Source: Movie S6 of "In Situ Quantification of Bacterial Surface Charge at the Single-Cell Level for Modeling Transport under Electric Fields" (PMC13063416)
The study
The authors place Staphylococcus epidermidis, a round bacterium without flagella, in a microchannel between two parallel carbon electrodes about 680 µm apart, track single cells, and calculate each cell's effective surface charge from its velocity. They compare growth phases and pH values.

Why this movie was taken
It is one of a set showing cells from different growth phases. The main text calls Movie S6 exponential-phase cells (7 h culture), but the supplementary list calls it stationary-phase cells (14 h), so the phase is unsure. Single-panel, unlabelled differential interference contrast (DIC) view at the channel midplane; no fluorescent marker. Cells outside the focal plane were not analysed. The usual conditions were deionized water at pH 5.8 and 0.38 kV/m, with the field along the image's vertical (y) axis; those of this clip are not stated. Frames were typically 200 ms apart, for 10–30 s. No clock or scale bar is seen in the two frames checked.

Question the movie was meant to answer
How do individual bacteria of this growth phase move in the channel, and how much do cells differ from one another?

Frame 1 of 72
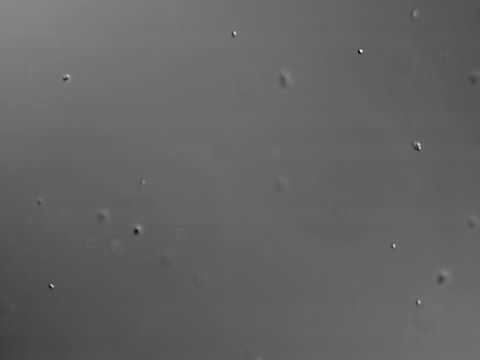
The system is a dilute suspension of *Staphylococcus epidermidis*, round cells without flagella, so any travel must come from outside forces: the electric field, fluid flow, settling or Brownian motion. From other work, the staphylococcal envelope is a thick peptidoglycan wall threaded with teichoic acids. Their phosphates, together with wall and protein carboxyl groups, outweigh the positive amines (including D-alanine esters) near pH 5.8, leaving the surface net negative. A field should therefore pull cells toward the positive electrode, while viscous drag balances that pull almost instantly. Steady speed then reports effective charge, which is the charge left after partial screening by counterions, provided that bulk flow and electroosmosis are accounted for. Cells may differ because wall composition, size and division state differ.

At this moment the cells are sparse and well separated, so most should move independently. About ten are sharp, refracting bodies near the midplane; the blurred ones lie above or below it and would not be measured. Most sharp cells look compact, but one on the right is larger and lumpy, probably a pair or small cluster that stayed joined after division. A single frame cannot show whether the field is on or which way cells move, nor does their appearance settle the growth phase.

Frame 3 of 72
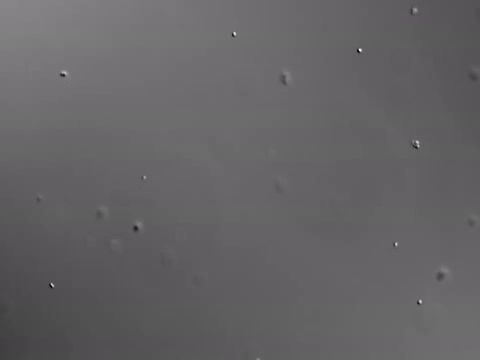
Most of the cells drift the same way along the field axis, so an outside influence is carrying them with random motion on top. Nearly all the sharp cells shift in one direction, by roughly a cell width for the fastest and barely at all for the slowest. One is almost stationary or slips slightly backward. Several also step sideways, some one way and some the other, which probably reflects Brownian kicks. For a sphere about 1 µm wide, such kicks approach half a micrometre in 200 ms, so this single step (the opening image is repeated) cannot show which speed differences reflect charge.

The shared direction fits electrophoresis of negative cells, but out-of-focus neighbours mostly move with them, and bulk flow could do the same; the polarity is not shown. One two-lobed body, probably an unseparated pair, appears to rotate, as Brownian torque would allow. A faint cell sharpens as it moves closer to the focal plane, so motion is three-dimensional.

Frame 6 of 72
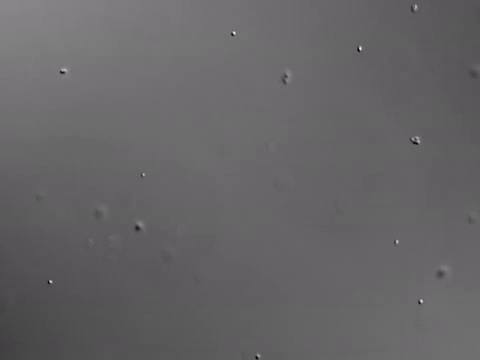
The cells keep drifting in the same direction along the field axis, so a steady force or flow is outlasting the random kicks. Most sharp cells advance by about half a cell width to a full width, while a few hardly advance. Sideways steps, which serve as an internal gauge of Brownian motion, go both ways and are smaller than the largest advances. The spread in advance is only a little wider than that sideways scatter, so much of the cell-to-cell difference could still be thermal rather than charge.

The lumpy body turns as it travels and now shows at least three lobes, making it a small cluster rather than a pair. It keeps up with the fastest single cells. Extra cells add both charge and drag, so electrophoresis allows this, but shared bulk flow would too.

Another body resolves into two lobes as it nears the focal plane, probably an unseparated pair, while a faint neighbour fades out of focus.

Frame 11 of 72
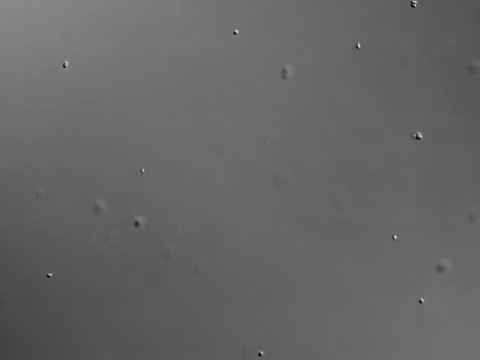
Steady drift keeps carrying the cells along the field axis in the same direction, and it now stands out more clearly from the thermal jitter. Sharp cells average about two-thirds of a cell width of advance, two to three times the typical sideways wander. This is expected because steady transport adds up with time, while Brownian displacement grows only with its square root. The spread in advance, from about a fifth of a width to just over one, still roughly matches the sideways scatter. One of the slowest cells even edges back before moving forward, so being slow here need not mean low charge. Defocused neighbours keep pace, leaving bulk flow possible.

At upper left, an apparent pair swings from lying across the field axis to nearly along it. Brownian torque could do this; field alignment is possible, but one turn cannot show it. Another body near the opposite corner resolves into lobes as it sharpens, probably cells still joined after division, while the earlier two-lobed body blurs out of focus.

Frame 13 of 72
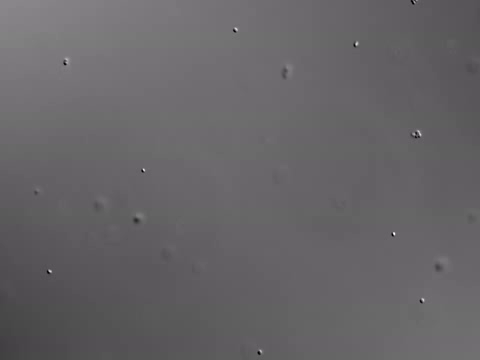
The same transport keeps carrying the cells along the field axis, but unevenly: several sharp cells advance by half a cell width or more, while two, one left of centre and one at lower right, make almost no headway. The lower-right cell's stall is not new. Since the opening image it has gained only about a third of a cell width, while the cluster has gained more than two. A sharp neighbour above it makes one of the longest advances in this interval. Uniform flow alone would not separate two cells at similar depth, so the stalled cell may carry less effective charge, feel slower local flow, or be briefly held back. A run of opposing Brownian kicks could also do it, although it would need several in a row. The left-of-centre cell has stalled for only one step, which a single kick could explain.

Defocused cells also move unequally: two at left match the fastest, but a blurred elongated body barely advances. Depth-dependent flow could contribute. The upper-left pair stays nearly along the field, too briefly to show alignment. The upper-right lobed body is leaving the view, and a shorter track leaves more thermal error in its speed.

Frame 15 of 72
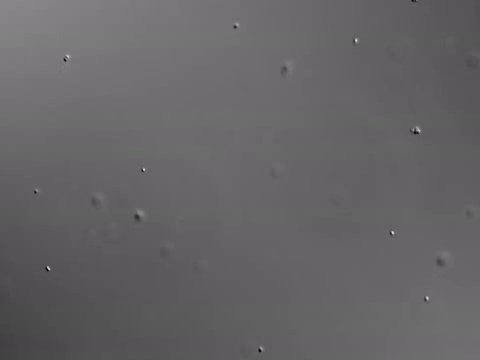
The transport still carries every sharp cell the same way along the field axis, and the lower-right cell, nearly still since the opening, now joins it. It advances about half a cell width and jumps nearly a full width sideways, while its formerly fast neighbour above advances only about a quarter of a width. The release argues against permanently weak charge in that cell, since surface chemistry should not change within a step. Thermal kicks, or the end of a brief hindrance or slower local flow, fit better.

The sharp cell left of centre is more interesting: it again makes almost no headway, and a small cell at far left, now sharpening, also lags. Repeated stalling makes weak effective charge more plausible for the former, although two steps are few, and contact with a surface would also restrain a cell.

The cluster advances nearly as far as the fastest single cells while turning. The upper-left pair tilts away from the field axis, weakening the case for field alignment and favouring rotational diffusion. Most blurred cells keep pace, so shared flow remains possible.

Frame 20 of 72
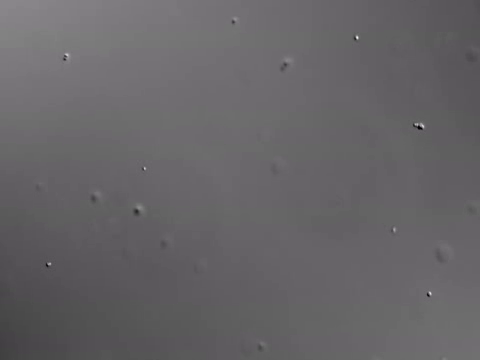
The shared transport keeps carrying the cells along the field axis, and most sharp cells gain about half a cell width to a full one. The single cell left of centre lags for a third interval, slipping slightly back before recovering. That persistence strengthens the case for weak effective charge, though a surface or slower local flow could also hold it back. The far-left cell, by contrast, catches up with the faster cells, so its earlier lag was probably thermal.

The upper-left pair advances little as it turns back toward the field axis, and the cluster rotates while keeping pace. The blurred elongated body that barely moved before now keeps up and resolves into two lobes, probably an unseparated pair.

Several sharp cells blur within one step, consistent with axial Brownian motion, though a small focus shift could contribute. Some defocused cells travel at least as far as the sharp ones, and sharp cells on the right share a sideways drift, so bulk flow remains a serious alternative to charge.

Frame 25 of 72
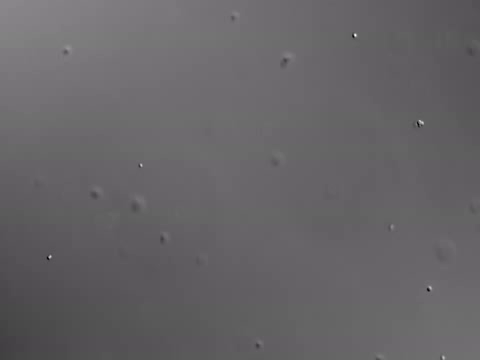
The shared transport keeps carrying the cells along the field axis, and the single cell left of centre now joins it. It gains about half a cell width or a little more, similar to the cluster and several other cells, and steps sideways just as far. This free movement makes adhesion unlikely and weakens the earlier case for weak charge, although its average progress is still low. The slowest sharp cell is now the upper-right single. The lower-right cell that had stalled at the start advances a full width, as does a sharp far-left body lying below the small cell, which has itself faded.

The upper-left pair, slow before, advances a full width, and its two lobes merge as it leaves focus. A neighbour blurs too while another sharpens, but several singles stay crisp, so individual axial diffusion fits better than a focus shift.

Blurred cells again travel as far as sharp ones or farther, keeping depth-dependent flow plausible. Sharp cells on the right no longer share one sideways drift, favouring thermal kicks for that component. The cluster rotates into a compact outline.

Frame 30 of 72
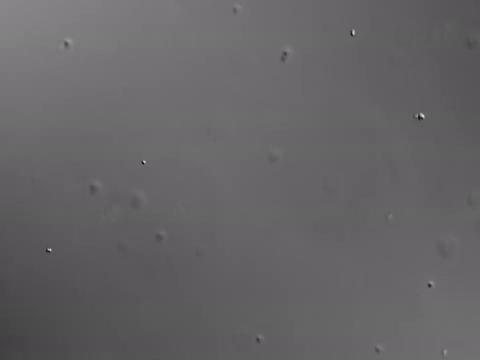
Drift along the field axis still carries all the tracked cells the same way, but their paths separate steady transport from chance. The cluster gains ground in both halves of the interval, whereas the sharp far-left body makes its whole advance early and then stalls, yet both end up about equally far along. A large thermal kick, with some help from the body's turning, best explains that jump, since effective charge should not change so abruptly.

The far-left body lengthens along the field and then lies across it, so it is probably a turning pair. This again argues against strong field alignment. The upper-right body, slow for a second interval, also looks elongated now, so it may be a pair.

The left-of-centre single gains only about half the cluster's distance while stepping as far sideways, so weak charge remains possible but unproven. A right-hand cell advances farthest while fading from focus, and blurred cells vary widely; thermal scatter and depth-dependent flow both fit. The upper-centre pair regains two distinct lobes as it nears focus.

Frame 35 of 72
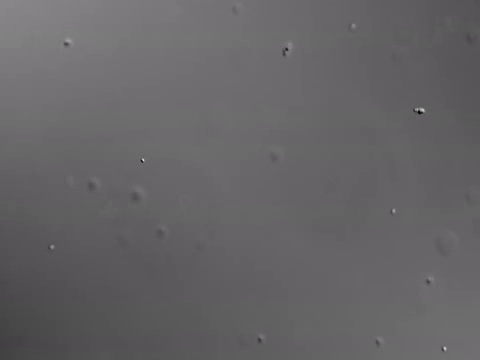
The same transport still carries most cells along the field axis, but another slow cell has lost its rank, so slowness over two intervals does not identify weak charge. The upper-right body, a laggard before, now advances about a cell width, as far as the cluster. It gains similar amounts early and late, so no single kick explains the change, though it also blurs and may have entered different flow.

The left-of-centre single again gains less than half the cluster's distance, nearly all of it late. Its repeated lag keeps lower effective charge plausible. The lower-centre cell creeps forward and slips back, while the upper-left pair hardly advances; both need longer tracks.

The cluster lengthens across the field axis as it rotates without losing pace. Two right-hand cells sharpen while the far-left body fades, consistent with independent axial diffusion. Blurred cells range from almost no advance to about a cell width, so motion is not one uniform flow, but depth-dependent flow remains possible.

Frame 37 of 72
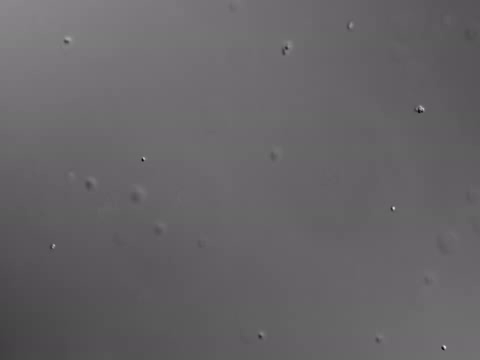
The same transport carries the sharp cells along the field axis, and two earlier laggards now lead. The lower-centre cell, which last crept forward and slipped back, makes the longest advance among the sharper cells, about two-thirds of a cell width. The upper-left pair, which had hardly moved, gains about half a width. Neither lag can be read as weak charge; thermal kicks explain such reversals better, because surface chemistry should not change this quickly.

The left-of-centre single again gains little, but the cluster advances only slightly farther this time, so this interval adds little to the case for low charge.

The far-left body sharpens into two lobes, supporting the reading that it is an unseparated pair, although it barely advances. The cluster turns from elongated across the field to compact, probably by rotational diffusion. One right-hand single comes into focus as its lower neighbour fades, again favouring individual axial diffusion. Blurred cells still range from almost still to well over half a width, so depth-dependent flow remains possible.

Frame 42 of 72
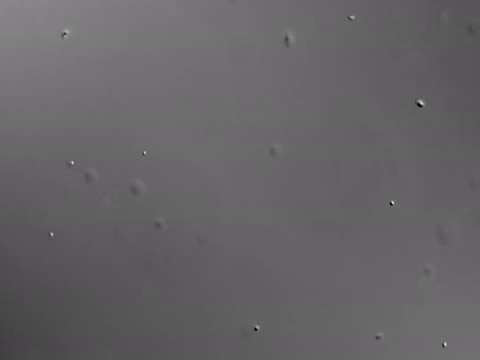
The same transport carries every sharp cell along the field axis, and the left-of-centre single now keeps pace with the cluster. Both gain about a cell width or slightly more, split similarly between the early and late parts of the interval. This weakens the case for low charge in that single; its earlier lag may have been largely thermal.

The far-left pair, which had barely advanced, now makes the longest run among the cells already sharp, about two widths, nearly all of it late. A change in surface chemistry cannot be this sudden, but the burst is also several times larger than an ordinary Brownian kick, so brief local flow probably contributed. A single that entered the field more recently at lower right gains only about half a width. The lower-centre cell reverses its sideways direction, as thermal motion would allow.

A blurred cell at left comes into focus while advancing as far as the far-left pair, and the upper-centre pair blurs. These opposite changes again suggest individual axial diffusion. The upper-right body turns from along the field to across it, another sign that field alignment is weak. Blurred cells advance too, so bulk flow remains possible.

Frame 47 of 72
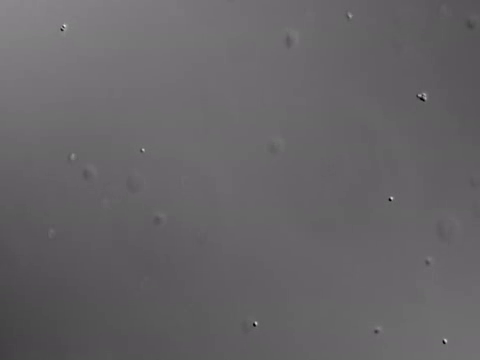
The same transport carries all the sharp cells along the field axis, but the left-of-centre single again gains less than half the cluster's distance. Having kept pace last time, it may have somewhat lower effective charge, although its shortfall still lies within the thermal scatter. Every cell seems to pause once together, which looks like a repeated image rather than a real stop.

The cluster turns from a compact outline to show three or more lobes, supporting my reading that it is a multicell aggregate. This is too fast for division. Most of its advance comes late with the turn, so part may reflect reorientation rather than faster transport.

The upper-left pair sharpens into two distinct lobes lying roughly along the field, while the two left-hand cells blur, again suggesting individual axial diffusion. A right-hand blurred cell advances nearly two cell widths as it nears focus, farther than any sharp cell, whereas the blurred upper-centre pair does not advance. Thermal scatter and depth-dependent flow both remain possible.

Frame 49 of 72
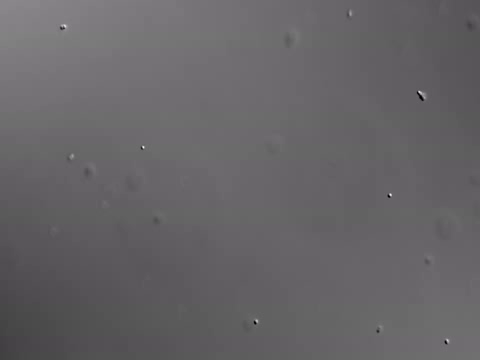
The same transport keeps carrying most cells along the field axis, and the left-of-centre single does not lag the cluster this time. It gains about half a cell width. The cluster's gain is similar or smaller, but is hard to measure because its outline changes as it turns. This again weakens the case for low charge in that single, whose lag comes and goes as thermal scatter would. The right-hand single advances slightly farther, whereas the lower-right single makes no headway yet steps nearly half a width sideways. Brownian kicks therefore remain about as large as the drift over a step this short.

The cluster turns from a three-lobed, roughly triangular outline to a narrow, oblique one with a fainter lobe behind. It is probably a compact group now seen closer to edge-on. Staphylococci divide in successive perpendicular planes (shown for *S. aureus*, PMC7427965) and can stay joined in such clumps.

The upper-left pair swings from along the field to nearly across it, more evidence against strong field alignment. Blurred cells range from no advance to about half a width, so depth-dependent flow remains possible.

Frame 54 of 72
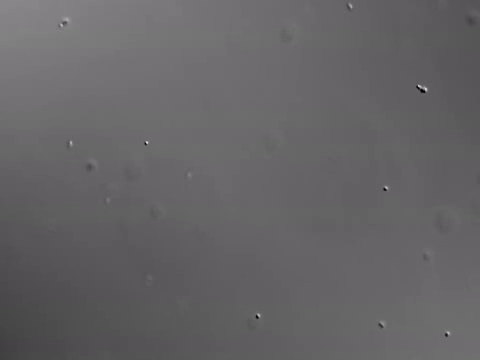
The same transport carries all the sharp cells along the field axis, and over this longer step drift again exceeds most sideways wander. The compact singles gain roughly one to one and a half cell widths. The lower-right single, which made no headway last time, is now among the farthest to advance, so its stall was probably thermal. The left-of-centre single gains about three-quarters of the cluster's distance and steps sideways almost as far. Its lag has returned, still too variable to establish low charge.

A left-hand body sharpens into an elongated shape, probably a pair, and runs more than two cell widths, split about evenly between early and late. One kick explains that less well; higher mobility or locally faster flow is possible.

The cluster swings further across the field axis without losing pace. The upper-left pair now shows a small bright spot beside it at a different focus, either a cell joined to it or a separate neighbour overlapping in projection. Several faint left-hand cells sharpen while another fades, favouring individual axial diffusion. Blurred cells also advance, leaving bulk flow unresolved.

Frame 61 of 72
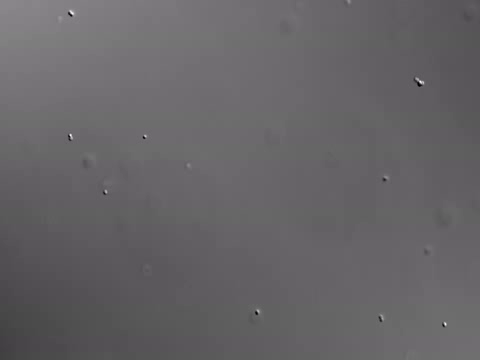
The same transport carries all the sharp cells along the field axis, and it now shows clearly because this interval covers more of the journey. The right-hand and lower-right singles gain about two cell widths and the lower-centre one under one, while most singles step sideways half a width or less. That spread looks wide, but it is no more than the usual step-to-step jitter would build up over an interval this long, so it adds no evidence of lasting mobility differences. The left-of-centre single nearly matches the cluster, so its lag again fails to persist.

The left-hand elongated body resolves into two lobes, supporting a pair, but only matches the cluster; its earlier fast run therefore does not establish higher mobility.

At upper left, the sharp two-lobed body moves away from the spot beside it, which fades. The spot was therefore probably a separate neighbour overlapping in projection, and the pair itself stays joined.

The cluster swings nearly across the field and back to oblique, as rotational diffusion would allow. Several blurred cells advance as far as the fastest singles, so bulk flow remains unresolved.

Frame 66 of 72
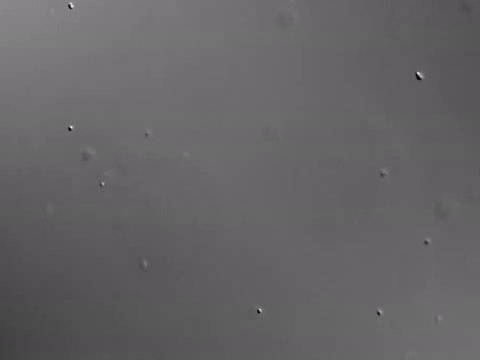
The same transport carries all the sharp cells along the field axis, but thermal motion still sets much of the ranking. The lower-centre single slips slightly back, then recovers, gaining only about a third of a cell width overall, while the two-lobed left-hand body gains nearly two widths, most of it late. The lower-centre cell has now lagged twice running, yet it led earlier, so weak charge remains unsupported. The rightmost lower cell fades as it steps sideways about as far as it advances. The left-of-centre single also fades after an early sideways step with little advance.

The left-hand pair now looks compact, probably because it has turned end-on rather than separated. The cluster likewise turns from an oblique, lobed outline to a compact one while advancing about as far as several singles.

A right-hand cell and a faint left-hand body sharpen as others blur, again favouring individual axial diffusion over a focus change. Several defocused cells advance over a width, leaving bulk flow unresolved.

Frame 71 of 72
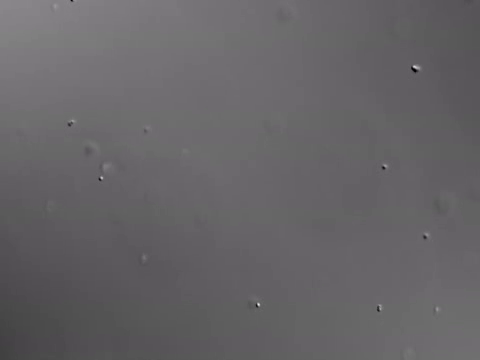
Over this interval the shared transport carries the sharp cells along the field axis almost evenly. The singles gain about a cell width and step sideways much less, so their differences are smaller than in the preceding intervals. The lower-centre cell, which had lagged twice, now keeps pace, making thermal scatter the likelier cause of its lag. The cluster advances farthest of the sharp bodies, mostly late and as it tilts further across the field.

The left-hand pair shows two lobes again after looking compact, so it had turned rather than separated. The sharp body beside the faded lower-right single also shows two lobes along the field after looking compact, so it too is probably an unseparated pair. A right-hand cell sharpens while a left-of-centre one fades, again fitting individual axial diffusion.

Blurred cells mostly keep pace, and the faded lower-right single outruns every sharp cell. The clip therefore shows steady transport with reshuffling speeds; without flow correction and longer tracks, it cannot establish lasting charge differences or the growth phase.

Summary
*Staphylococcus epidermidis* has no flagella, so its travel here comes from outside forces. From other work, teichoic-acid phosphates make the staphylococcal surface net negative (shown for *S. aureus*, PMC12505958). A field pulls the charged cell, drag balances the pull almost at once, and steady speed reports effective charge if bulk flow is removed. The 72 frames hold only 30 distinct images, so the clip covers about 6 s at the usual 200 ms interval. Every body followed at length drifts the same way along the field axis. Sharp bodies followed throughout travel about 10–15 apparent cell widths, while net sideways wander stays near two or less. If a companion clip's scale bar applies, the mean drift is about 4–5 µm/s and sideways jitter is about 0.45 µm per image, close to the Brownian motion expected of a 1 µm sphere. Over one or two images this jitter blurs the drift and reshuffles the speed ranking. Cells also enter and leave focus independently, and paired cells and a small cluster turn as they travel. No division or lasting adhesion is evident. Defocused cells advance about as far as sharp ones, so electrophoresis and shared flow remain entangled.

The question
The movie answers this partly. The cells move together along the field axis, with thermal jitter. Over the whole clip the cluster, the right-hand single and the upper-left pair agree closely, and the lower-right single covers about 85% of the cluster's distance. The left-of-centre single covers only about two-thirds, and the lower-centre single about three-quarters from frame 11 to 71. Once the shared motion is removed, differences between bodies amount to roughly 15% of the mean speed. That exceeds chance, but depends mainly on two bodies: the slow left-of-centre single and the fast left-hand pair. Without them the remaining spread is what jitter alone would give. Short records mislead: the lower-right single hardly moved from frame 1 to 13, then ran as fast as any single after frame 35 while out of focus. In the no-field companion clip, cells showed a slow sideways drift but almost none along this axis, and another companion clip drifted the opposite way. That fits a field-driven motion with changing polarity, but those are separate recordings, so flow in this clip is unmeasured. Without its polarity, voltage, own scale and flow correction, charge cannot be calculated, and one clip cannot identify the growth phase.

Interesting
1. The left-hand pair outruns the cluster by about a third between frames 35 and 71, while the left-of-centre single lags overall. They could differ lastingly in wall charge, for example through teichoic acid D-alanylation, or in local flow. Each differs from the average by only two to three times its thermal uncertainty and was picked out afterwards, so confidence is low. Reversing the field repeatedly on the same cells, with neutral tracer beads and a *dlt* mutant, would test this.

2. The multicell cluster travels about as far as the fastest single followed throughout. Charge and drag may rise together with cell number, or shared flow may dominate. Its pace is clear, but the cause is uncertain. Comparing singles, pairs and clusters with field on and off would test it, and would show whether a single-sphere drag model misstates cluster charge.

3. Joined cells keep turning without settling along the field (cluster, frames 13, 35 and 49; upper-left pair, frames 13 and 49). Rotational diffusion probably overcomes any aligning torque. Confidence is moderate. Orientation statistics across field strengths would test it, and counting joined cells in timed cultures would show whether incomplete separation tracks growth phase.

